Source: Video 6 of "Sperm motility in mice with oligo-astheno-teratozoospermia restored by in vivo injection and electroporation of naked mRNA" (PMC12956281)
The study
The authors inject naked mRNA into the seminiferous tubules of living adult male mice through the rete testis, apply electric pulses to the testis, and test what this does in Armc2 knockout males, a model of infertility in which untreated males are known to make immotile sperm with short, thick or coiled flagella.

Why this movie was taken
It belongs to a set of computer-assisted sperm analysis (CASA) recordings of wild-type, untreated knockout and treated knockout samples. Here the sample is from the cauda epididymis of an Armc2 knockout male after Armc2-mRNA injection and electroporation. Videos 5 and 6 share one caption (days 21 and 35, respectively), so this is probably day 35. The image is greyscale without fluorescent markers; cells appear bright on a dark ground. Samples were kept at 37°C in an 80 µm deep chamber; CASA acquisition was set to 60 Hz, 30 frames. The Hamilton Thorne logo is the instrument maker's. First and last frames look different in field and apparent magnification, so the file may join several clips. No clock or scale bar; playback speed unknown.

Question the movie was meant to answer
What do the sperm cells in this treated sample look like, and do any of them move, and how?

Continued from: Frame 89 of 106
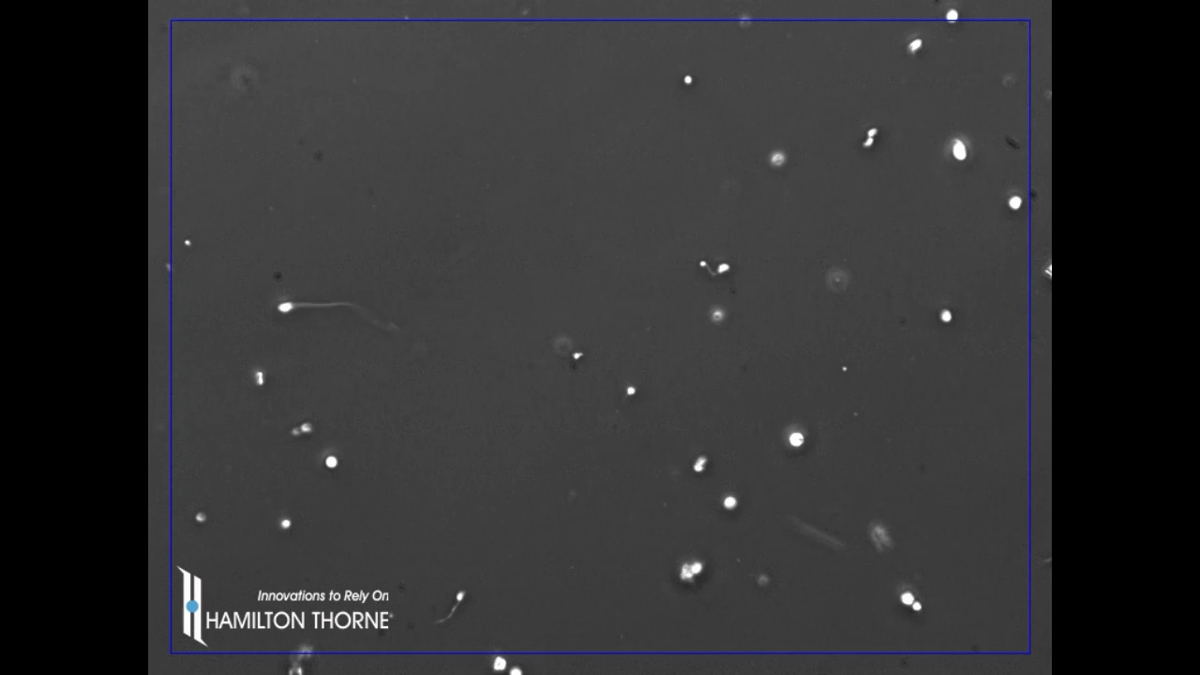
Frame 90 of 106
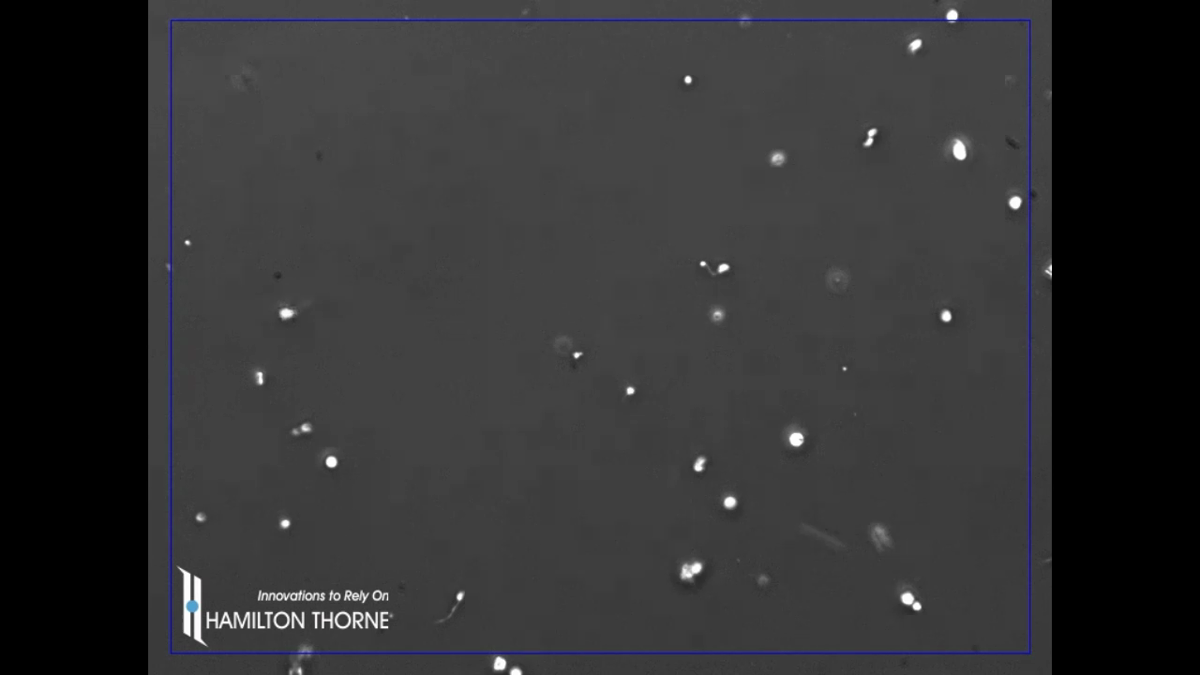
The long-tailed sperm probably bends its flagellum here, which favours a moving wave over the fixed kink I considered. Its tail has left the line it held behind the neck. Only a faint stub remains, now angled to the opposite side from the earlier distal bend, and the head has shifted sideways by a little under half its length while its neighbours hold still. A sideways head swing with a reoriented neck is what dynein sliding near the flagellar base would produce. The missing length has probably swept or rolled out of focus in the deep chamber, although compression may have erased some of it.

The sperm makes no forward progress yet, so one swing shows neither a repeating beat nor propulsion. The shorter-tailed sperm low in the field barely changes, and the kinked and rounded cells stay inert. Repeated reversals and head-first travel would establish whether this sperm swims.

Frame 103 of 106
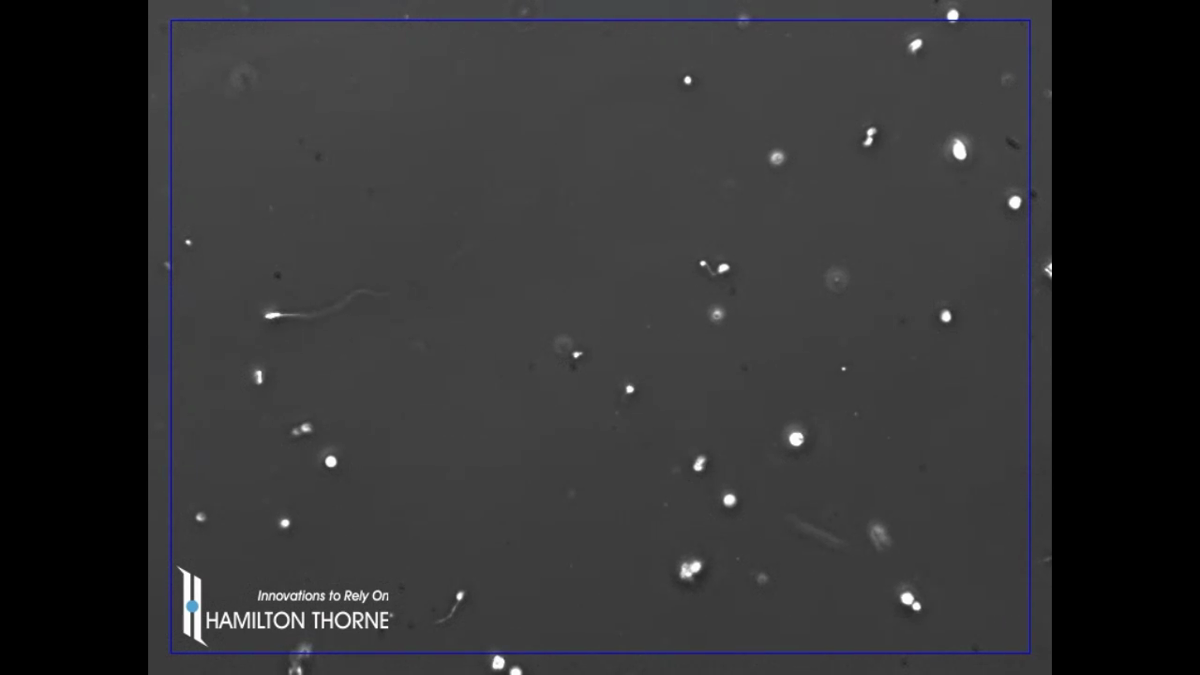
The long-tailed sperm swims, but inefficiently. Its axoneme completes about two rounds of bending: the flagellum arches deeply to one side, flattens, arches again, then relaxes into a shallow S as the curve behind the neck reverses and the crest of the arch moves tailward. That travelling bend rules out the fixed kink, and the full tail's return shows that the earlier stub was only a loss of visibility.

The head tilts with each arch and levels as the tail flattens. It also slips back between forward surges, so net head-first progress is only about half a head length per cycle while neighbours hold still. The large bends favour one side, as in hyperactivation, but uneven dynein control in a partly rescued axoneme could look similar; this short clip cannot separate them.

The shorter-tailed sperm low in the field shows no beat, so a visible tail does not guarantee motility. ARMC2 from the injected mRNA remains the probable, though not directly shown, cause of the rescue in this minority.

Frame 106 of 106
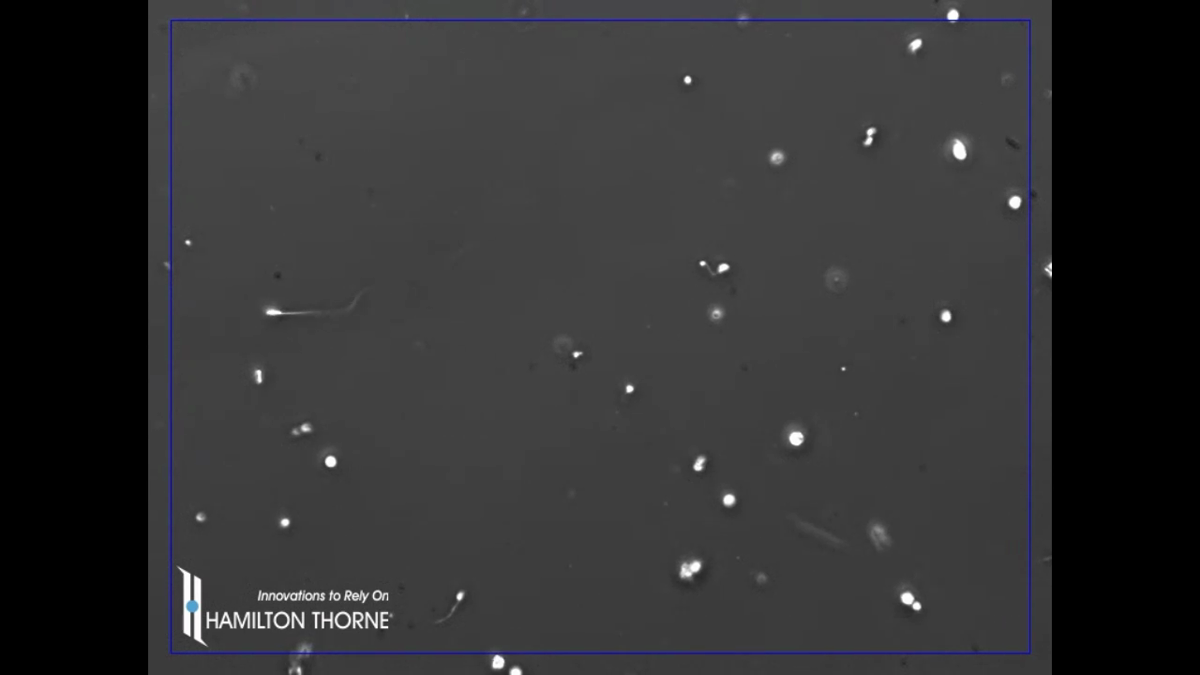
The long-tailed sperm passes its bend down the axoneme, in what looks like the recovery part of its beat. The flagellum behind the neck straightens while the upward bend moves tailward from near the start of the tail to beyond its midpoint and sharpens there. Dynein sliding is therefore probably relaxing near the base while it stays active farther back. The head levels and shifts sideways slightly but gains no ground, consistent with the pauses and slips between surges noted before. The tail is again straight behind the neck and bent farther back, as when this clip began, but the distal bend now points to the opposite side, so this axoneme can bend both ways even though its deepest arches favour one side.

The shorter-tailed sperm and the compact cells remain inert to the end. Across the movie, a minority of sperm have long tails that beat, with progress varying from steady to inefficient, among many that look like unrescued *Armc2* knockouts. That pattern fits ARMC2 from the injected mRNA restoring flagellar assembly in only some germ cells, though these clips neither show the protein nor measure the motile fraction.

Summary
A sperm swims when dynein motors slide axonemal microtubules and bends travel along its flagellum. ARMC2 is known to be needed to build that axoneme in the testis (knockout mouse sperm lack the central pair, PMC13246696), so injected mRNA must act there before sperm reach the cauda. Without a clock, frame numbers serve as times. The movie joins six clips, and one sperm swims in each. The first two (2–18 and 19–36) show one field, displaced and refocused, with mostly inert, compact cells; one elongated cell advances about one head length with a rocking head, then a tailed sperm advances nearly two. Four more magnified clips follow: a nearly straight swimmer (37–53), one that slides past a short-tailed cell and pushes its rod aside (54–71), one whose tail forms arcs and an S shape (72–88), and a slower one with deep bends (89–106). In all six the head swings repeatedly, about every four to seven frames. Apart from the pushed short-tailed cell, neighbours stay fixed within each clip, excluding flow. Most resemble unrescued knockout sperm, round germ cells or debris.

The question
The movie answers the question clearly for this sample: most cells are compact, folded, stubby or kinked and inert, while a minority have long, thin flagella and swim head first. The swimmers at 37–53, 54–71 and 72–88 each gain more than two head lengths by alternating bends; the one at 89–106 beats but gains just under one. It answers the cause only partly. The companion recordings help: no cell swims in either untreated-knockout field, while dozens do in wild-type fields. ARMC2 from the mRNA is therefore the likely explanation, but the protein is not shown. The dense first field has one visible swimmer per clip among well over a hundred bodies, yet the motile fraction cannot be estimated, because fields may have been chosen for swimmers and some bodies may not be sperm.

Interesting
1. The swimmers beat differently: most advance steadily, whereas the last arches deeply, mainly to one side, and slips back by more than half a head length between surges (89–106). This could be hyperactivation, incomplete axoneme repair or loose attachment; normal mouse sperm also alternate forward and backward progress and can be tethered (PMC4354980). The difference is fairly certain, the cause is not. Waveform tracking against wild type, with and without capacitation, then electron microscopy of central-pair integrity, would separate them.

2. One sperm has a thin, curved, shorter tail whose shape does not change (89–106). Partial ARMC2 might extend a flagellum without making it motile, although the cell could be dead, stuck or simply an unrescued knockout. Confidence is low. Viability staining, ATP reactivation of demembranated sperm, and axonemal immunostaining could test this.

3. Round cells are common in this cauda sample (for example, frames 2 and 89). They could be germ cells shed early because of the mutation or the procedure, or cytoplasmic bodies. Their presence is clear, their identity is not. DNA and acrosome staining, compared among untreated knockouts, sham-electroporated and wild-type males, would tell.

